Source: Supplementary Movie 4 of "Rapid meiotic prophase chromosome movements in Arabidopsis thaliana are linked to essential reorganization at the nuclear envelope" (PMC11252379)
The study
The authors film intact anthers dissected from flower buds by 3D confocal time-lapse, track centromeres through the stages of meiotic prophase I, and compare meiocytes (cells in meiosis) with surrounding somatic cells, and wild type with mutants.

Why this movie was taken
It is one of four wild-type movies (3 to 6), one per stage: leptotene, zygotene, pachytene, diplotene. This one is zygotene; the stage was set after filming by fixing, spreading and DAPI-staining the same anther. Green is GFP-CENH3, marking centromeres in meiotic and somatic cells. Magenta is REC8-RFP, which specifically labels meiocytes; magenta at the anther edge can be chloroplast background from somatic cells. Single overlay panel. The acquisition lasted 119 s; no clock is visible in the two frames checked. A scale bar is drawn, but its length was not available. The legend says tracks are shown for three meiocytes and several somatic centromeres; none are visible in the first and last frames checked.

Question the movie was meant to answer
How do centromeres behave over time in zygotene meiocytes, compared with those of somatic cells in the same anther?

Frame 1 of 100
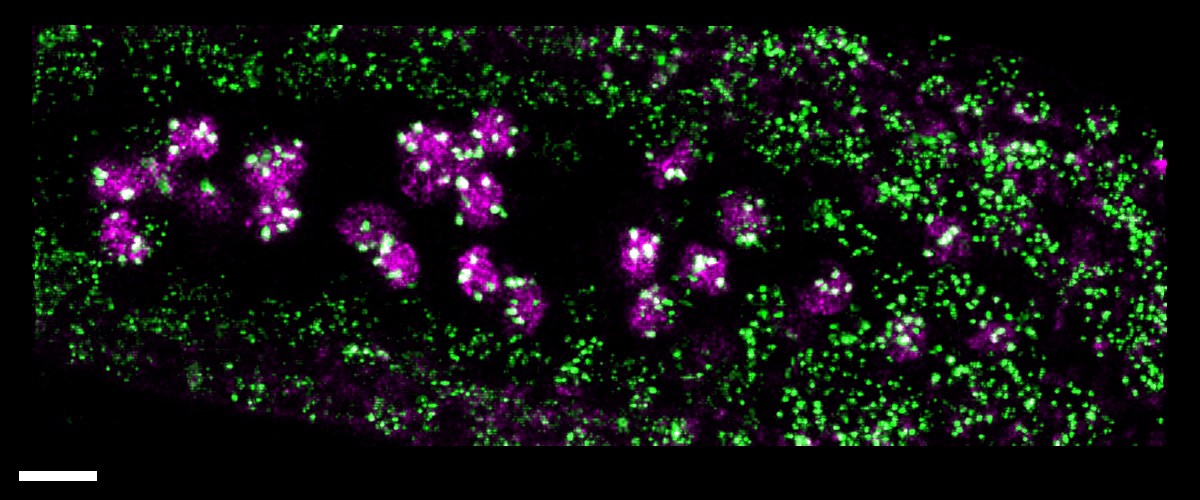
In this anther, male meiocytes are in zygotene, when homologous chromosomes are finding each other and synapsing, while the surrounding somatic wall tissue serves as a built-in control. REC8, the meiotic cohesin that holds sister chromatids together along chromosome axes, fills about twenty nuclei inside the locule, with a grainy, partly thread-like texture as expected of condensing axes. The dark space around these nuclei is mostly unlabelled cytoplasm and locule.

GFP-CENH3, the centromeric histone, marks centromeres in both cell types. Each meiocyte nucleus shows only a handful of large, bright foci, whereas the wall carries many small ones. Arabidopsis has ten chromosomes, so some large foci are probably associated or paired centromeres, although a shallow optical depth would also lower the count. Many foci sit at the rim of the REC8 territory, consistent with centromeres lying near the nuclear envelope.

In many species, meiotic chromosomes are moved by cytoskeletal forces passed through SUN–KASH bridges in that envelope, probably helping homologues meet and entanglements resolve. Over two minutes, the film tests whether meiocyte centromeres travel more than somatic ones. This single frame gives the starting arrangement, but says nothing yet about motion.

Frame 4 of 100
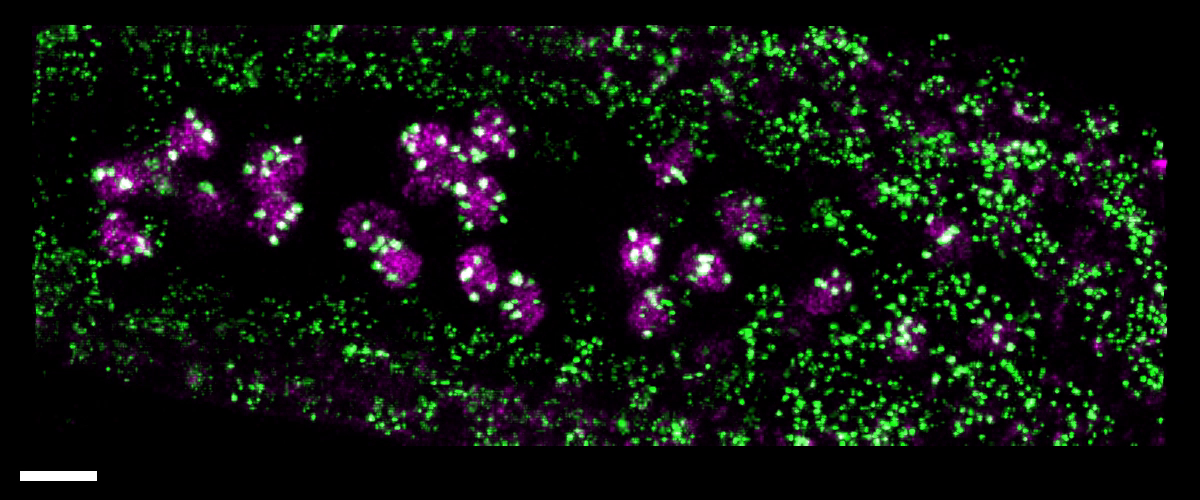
The meiocytes are already moving their centromeres, while the somatic wall holds its own nearly still. Within a single sampling step of about 7 s (18 distinct images over 119 s), the large GFP-CENH3 foci in several zygotene nuclei shift along the nuclear rim and relative to one another. In one of two touching meiocytes on the left, foci that were scattered now line up along one edge. The small somatic foci keep almost the same pattern, even right beside moving meiocytes, so drift of the whole anther cannot explain the shift.

The REC8 territories stay largely in place, so motion is mostly within the nuclei. Changed spacing between foci argues against simple in-plane rotation, though tilting in depth could contribute. Probably, cytoskeletal forces passed through the nuclear envelope pull on chromosomes, carrying centromeres along. The shift appears in one step after three near-identical frames, which are repeats of one acquired time point, so it is no evidence of pause-and-jump motion.

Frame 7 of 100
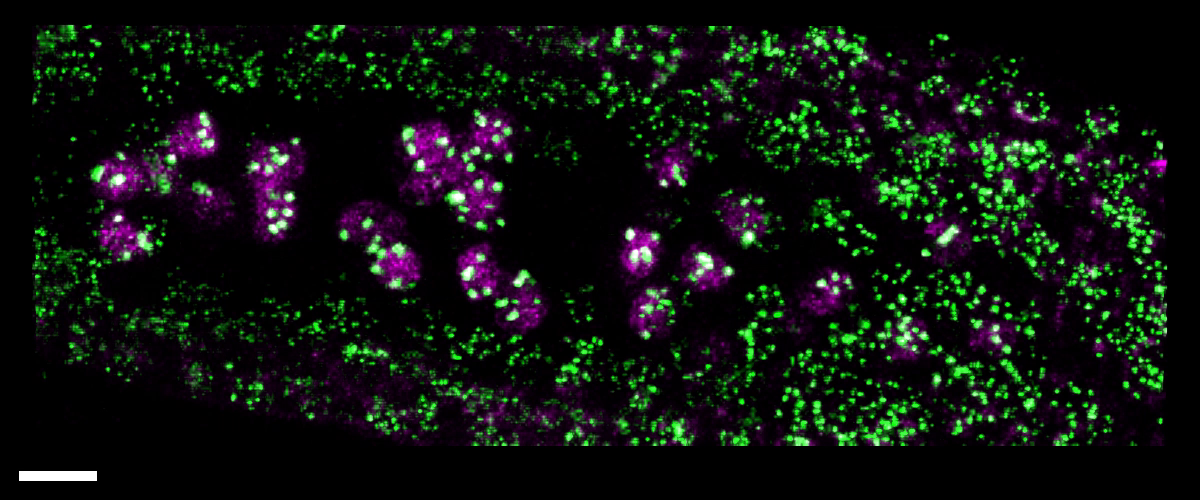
The zygotene meiocytes keep rearranging their centromeres, and neighbouring foci within one nucleus do not travel as a block. In the left-hand touching pair, the row of GFP-CENH3 foci noted earlier has already broken into a more compact group, so that alignment was transient. In the upper group, a clump at the edge of one nucleus spreads into separate foci, while in a nucleus below, two rim foci draw closer together. The clump was probably a loose or overlapping grouping rather than fused centromeres, although superposition in depth could mimic this.

In the most active nuclei, foci shift by about their own width in this single 7 s step, while REC8 territories barely move and nearby somatic foci keep their pattern. This fits chromosomes being pulled individually at the nuclear envelope, perhaps with centromeres towed by moving ends, but the film does not label the force generators.

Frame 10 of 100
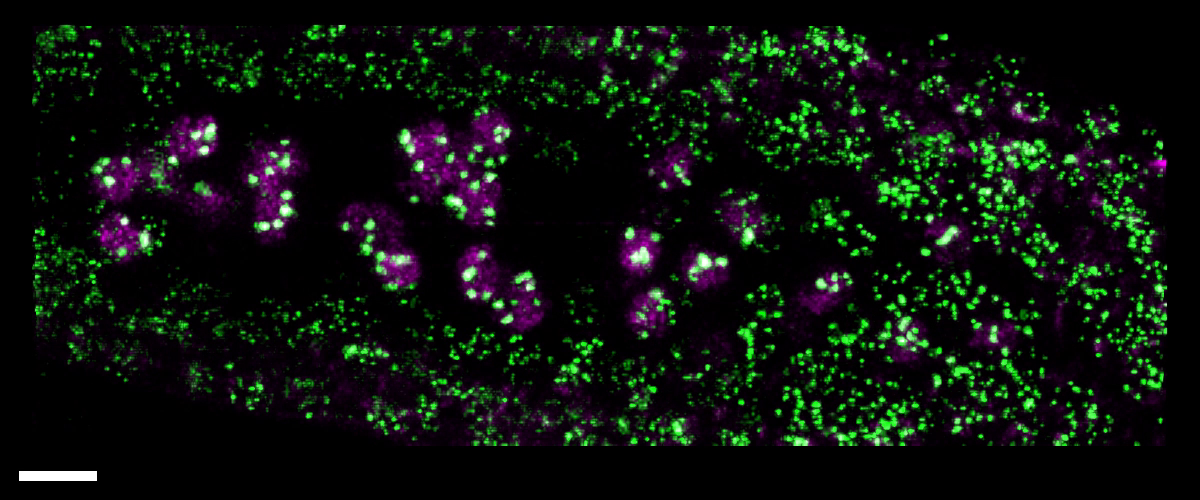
Zygotene centromeres gather and scatter within seconds, but not equally in every meiocyte. In the lower nucleus of the left-hand touching pair, the compact group of GFP-CENH3 foci opens into an arc along the nuclear rim, so rim alignment can come and go. In the upper group, one nucleus does the reverse and draws three foci into a tight cluster, while a large clump at the edge of the nucleus below it largely persists. That clump may be a more stable centromere association, although overlap in depth could look the same.

Just below this group, another meiocyte keeps nearly the same four-focus pattern. Neighbours sharing one locule therefore do not move in step, which suggests that forces act on each nucleus separately, probably through its own cytoskeleton and envelope bridges. A single interval cannot show whether the quiet cell is slower or only briefly still. Somatic centromeres nearby again hold their pattern.

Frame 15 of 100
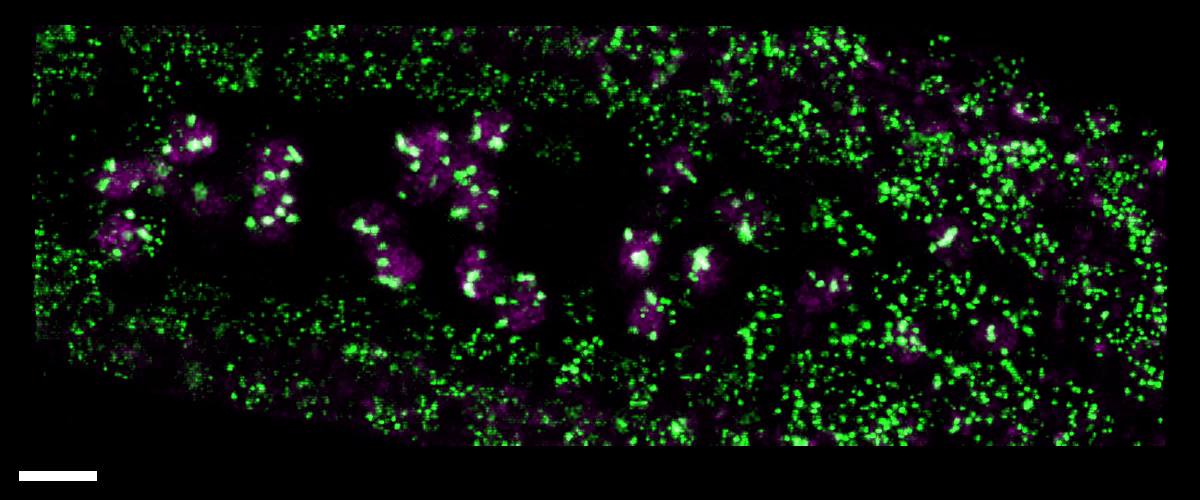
Zygotene meiocytes continue to rearrange their centromeres, and some shifts now persist across successive time points. In the lower nucleus of the pair below the upper group, a bar of GFP-CENH3 foci crossing the interior moves toward the rim in two steps the same way, about two focus-widths in all over roughly 14 s, ending packed against foci already there. Its partner meanwhile draws a loose string of foci into a tighter cluster. A two-step run hints at sustained pulling rather than pure jitter, but is too short to rule out chance.

The quiet four-focus meiocyte now brings its edge foci together, so its stillness was temporary, and activity probably fluctuates within each cell. The large clump in the upper group shifts yet stays together, slightly more compact, modestly strengthening the case for a real association. Somatic centromeres nearby hold their pattern.

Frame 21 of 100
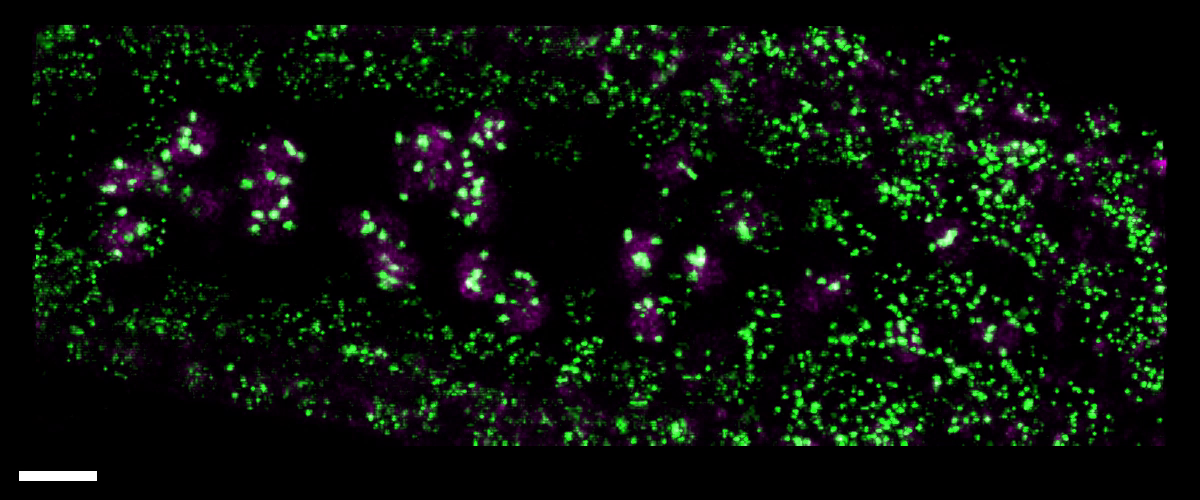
Zygotene meiocytes are now pulling groups of centromeres apart. In the upper group, the large GFP-CENH3 clump I had favoured as a stable association opens into separate foci, which by the second update lie strung along the side of the nucleus. Much of that clump was therefore loose or overlapping, and the earlier reading is weakened. In the nucleus above and to its left, two foci touching at the rim separate over two consecutive updates: one stays near the edge while the other moves inward, roughly doubling their spacing. Such sustained separation fits individual chromosomes being moved differently, although tilting in depth could contribute. If forces act this way, they could probably break chance or non-homologous contacts as well as create new encounters.

The formerly quiet meiocyte instead keeps its edge foci together and slightly tightens them, so dispersal is not synchronised. REC8 territories stay largely in place, and the adjacent somatic centromeres hold their pattern.

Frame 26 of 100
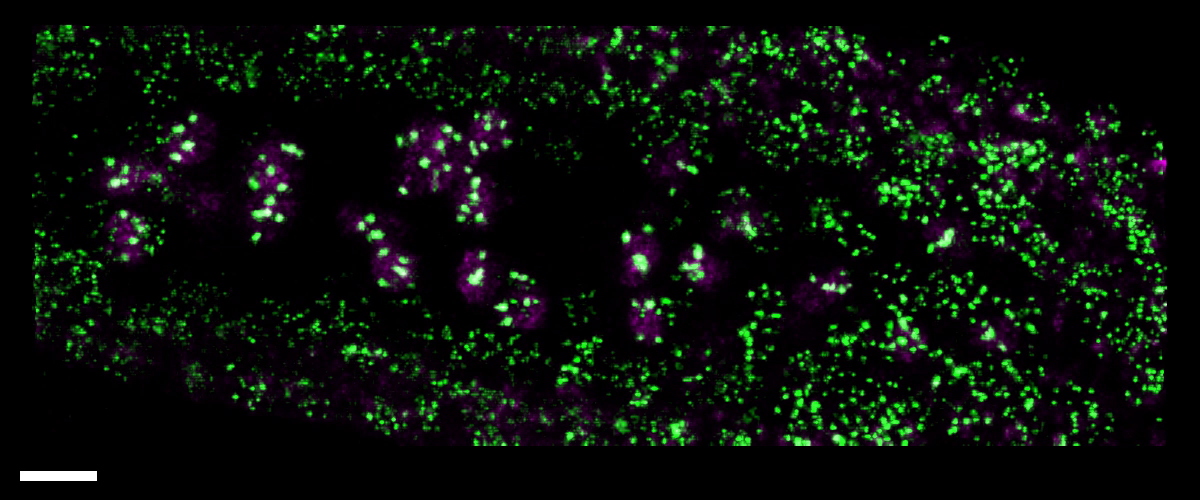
Zygotene meiocytes are now separating centromeres that had looked like a single mass. In the upper-left nucleus of the upper group, one large GFP-CENH3 focus resolves into two, and at the next update they stand about three focus-widths apart. It therefore probably held at least two centromeres. In fixed wild-type Arabidopsis, centromere signals fall from about nine at leptotene to about four by zygotene, and recombination mutants show that non-homologous centromeres can couple too (PMC3330102). This could be such a contact being pulled open, although foci sliding out of overlap in depth would look alike.

In the pair below, the upper nucleus strings its clump into a short row and then regroups it, while the lower nucleus breaks up its packed rim foci, so arrival at the rim was not lasting anchorage.

Some contacts hold: the formerly quiet meiocyte draws its edge foci into one compact mass, and a rod-like rim cluster persists in the neighbouring nucleus on the left. Contacts thus probably differ in strength or pulling load. Somatic centromeres still keep their pattern.

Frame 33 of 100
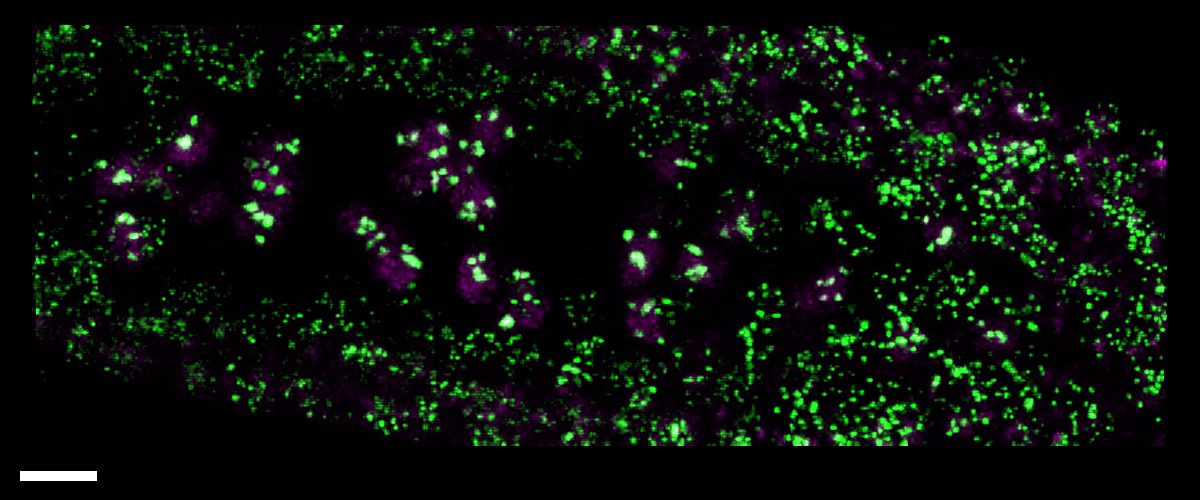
The zygotene meiocytes now show that centromeres can be swept together to one side of a nucleus. In the lower nucleus of the pair below the upper group, GFP-CENH3 foci spread through the interior shift toward one flank at the first update. By the second, most have packed into a bright bar there, leaving much of the REC8 territory without foci. Such a coordinated shift probably reflects several chromosomes being pulled the same way, or the nucleus partly rotating, which would carry them as a group.

The contacts I called persistent are loosening. The compact mass in the formerly quiet meiocyte sheds one focus, which ends up beside a rim focus that had stayed apart, and the rod-like rim cluster in the nucleus on the left breaks into smaller ones. Meanwhile, the meiocyte to the lower right of the quiet cell brings two rim foci into one large focus. Gathering and release thus run in parallel across the locule, as expected if most of these contacts are transient, though overlap in depth could contribute. Somatic centromeres still hold their pattern.

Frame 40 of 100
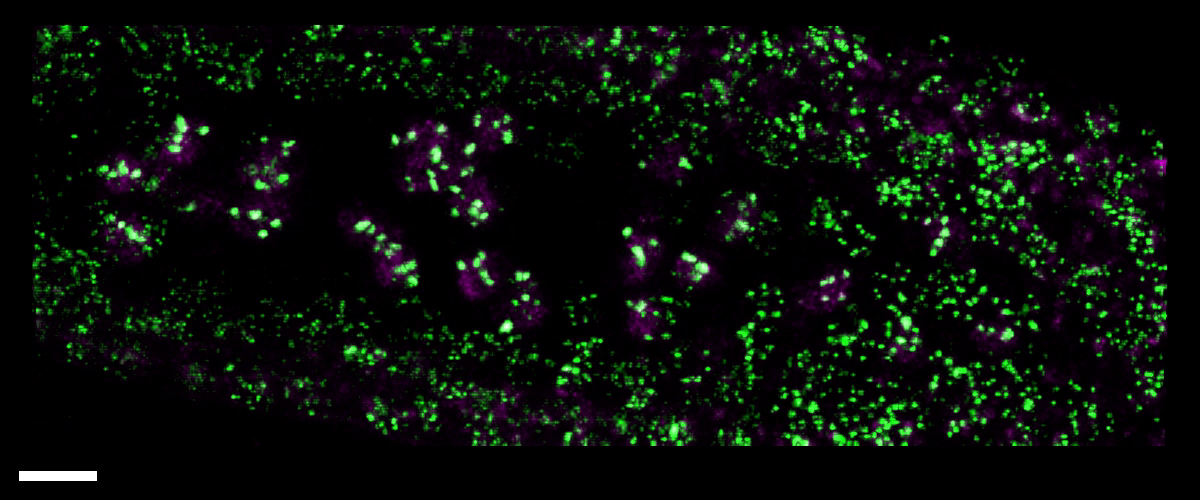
The zygotene meiocytes are now mostly releasing gathered centromeres, over three successive updates (roughly 20 s). In the lower nucleus of the pair below the upper group, the bright GFP-CENH3 bar divides stepwise into several foci, but these stay near the same flank. The contacts therefore loosen without the whole arrangement swinging back, which suggests separate pulls on individual chromosomes, though tilting in depth could contribute. At the far left, the topmost meiocyte stretches its compact mass and then parts it into distinct foci.

In the stacked pair just right of that cell, the lower nucleus opens its clump at the first update and then nearly holds the new pattern, while the upper one gathers its central foci and disperses them again. Rapid change and relative calm thus coexist in neighbours, probably because pulling on each nucleus varies independently. The large rim focus formed below and right of the formerly quiet cell persists, so some contacts outlast several updates. Adjacent somatic centromeres keep their pattern.

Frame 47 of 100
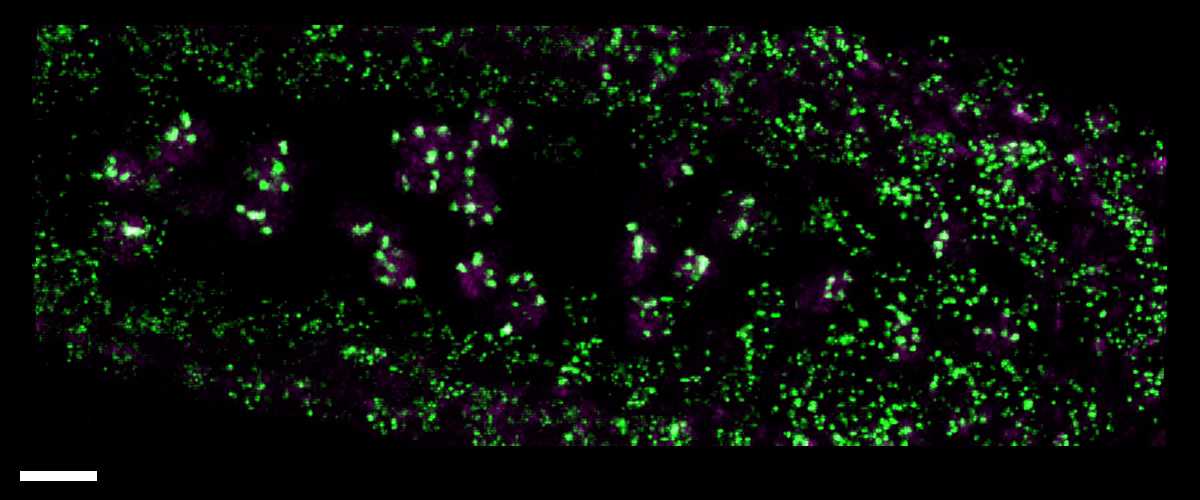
The zygotene meiocytes are redistributing centromeres across their nuclei, and foci held on one flank about 14 s ago can now reach the other. In the lower nucleus of the pair below the upper group, the GFP-CENH3 foci slide toward the lower rim at the first update. By the second, they form an open arc extending to the opposite flank. The flank bias I stressed in the last note was therefore short-lived, lasting some 20–30 s. Because spacing changes too, separate pulls on chromosomes probably contribute, though partial nuclear rotation could carry several together.

Release is no longer dominant. The lower nucleus of the stacked pair draws two separated foci back into a bar, and the lowest far-left meiocyte compacts its diagonal row. Meanwhile, the formerly quiet cell breaks its chain apart. Such re-gathering probably lets centromeres meet repeatedly, although overlap in depth could mimic contact.

The large rim focus below and right of that cell still persists, suggesting a firmer association. Nearby somatic centromeres change only slightly.

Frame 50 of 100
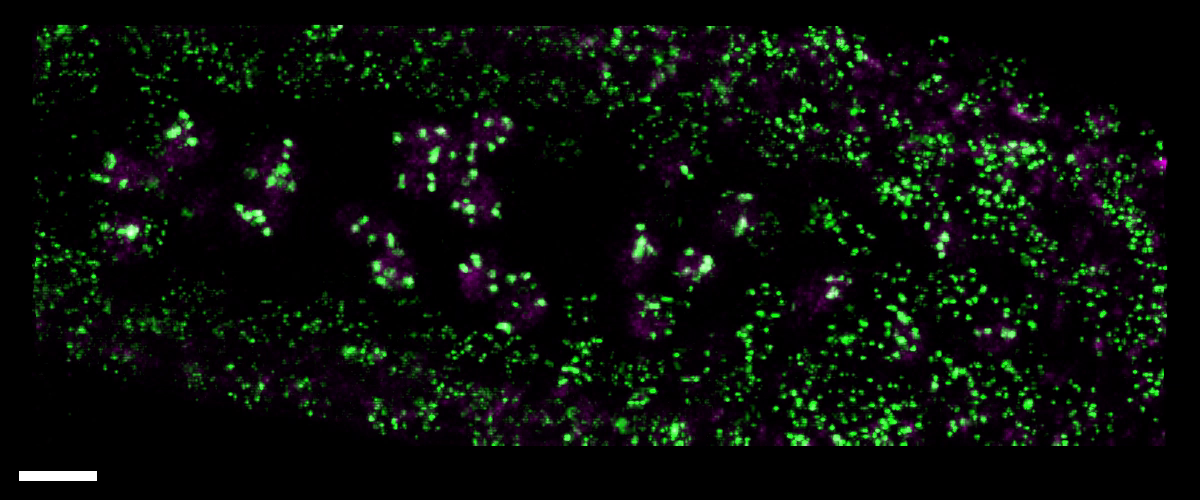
The zygotene meiocytes are opening some centromere groups while gathering others, even in touching cells. In the pair below the upper group, the upper nucleus splits its GFP-CENH3 bar into about three foci. The lower one draws several foci toward its lower rim and leaves one near the top, so a gap opens within its arc. That change in spacing points to unequal pulls on chromosomes more than to a turn of the whole nucleus, though tilt in depth could add to it. In the stacked pair to the left, the upper nucleus packs its separated central foci into one irregular mass, while the lower one nearly holds its pattern.

In the formerly quiet cell, two touching foci part and a clear gap opens between them, while a pair at the upper rim stays joined. Contacts within a single nucleus therefore also differ in how long they hold, probably because they differ in strength or load. The large rim focus below and to its right changes shape but keeps its size and brightness, so that association still holds. Somatic centromeres hold their pattern. All this rests on one update.

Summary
Zygotene meiocytes keep their centromeres in continual motion while synapsis is under way, whereas the somatic wall holds its centromeres nearly still. In other species, cytoskeletal forces reach chromosomes through SUN–KASH bridges in the nuclear envelope. A similar system probably acts here, although none of its parts is labelled. Frames 1 to 50 show the whole 119 s acquisition as 18 images, one every 7 s. Frames 51 to 100 replay the same period as centromere tracks.

By the first update, at 7 s, large GFP-CENH3 foci had shifted along nuclear rims and changed their spacing. By about 21 s, some nuclei gathered foci while others scattered them. Around 49–63 s, apparently single masses separated, and near 77 s one nucleus had swept most foci to one flank. Those foci loosened by 98 s and spread across the nucleus by 112 s. At 119 s, neighbouring nuclei were still opening and re-forming groups. REC8 territories stayed largely in place but dimmed steeply from the start, probably through bleaching rather than cohesin loss.

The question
Zygotene centromeres move rapidly and rearrange within confined nuclear territories, while somatic centromeres stay nearly fixed. Frames 1, 10, 21, 40 and 50 show meiocyte patterns that change repeatedly beside somatic patterns that persist. Even REC8-positive nuclei among somatic foci at the right change, so tissue drift cannot explain the difference. The tracks (frames 51–100) agree. Centromeres in the three tracked meiocytes step roughly three to six times farther per 7 s than the eight somatic ones, in projection. They draw long, partly curved paths within about one nuclear width, whereas somatic tracks stay almost points. By the same measure, the leptotene companion movie gives meiocyte steps of only about 0.8–1.7 times the somatic ones, so the motion is not simply a general feature of meiocytes. Speed in real units and motion in depth remain unmeasured here, since the bar length is unknown. Changing distances between foci argue against simple in-plane rotation, but not against tilting.

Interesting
First, meiocytes in one locule do not move in step, and they differ in speed. The quiet cell first seen at frame 10 kept moving its foci about half as far per step as its most active neighbours, yet it rearranged fully by frame 50. Each nucleus may experience its own load. I am fairly confident of the asynchrony, less of the cause. Longer 3D tracking with cross-correlation between cells, plus actin and microtubule inhibitors, would test this.

Second, many centromere groups dissolve within one to three updates, but some last. A large rim focus formed by frame 32 persisted to frame 50, about 40 s, and in one tracked meiocyte two inner foci that joined by about frame 13 stayed one mass to the end, some 90 s. Contacts may differ in strength, perhaps between homologous and non-homologous partners. Confidence is moderate, because overlap in depth can mimic contact. Chromosome-specific labels and contact-lifetime measurements in synapsis mutants would help.

Third, some foci lie at or beyond the visible REC8 edge (frames 10 and 40), perhaps where pulling deforms the envelope locally. Confidence is low, since fading REC8 makes that edge unreliable. Imaging a nuclear-envelope marker with centromeres and telomeres in wild type and SUN mutants would test it.

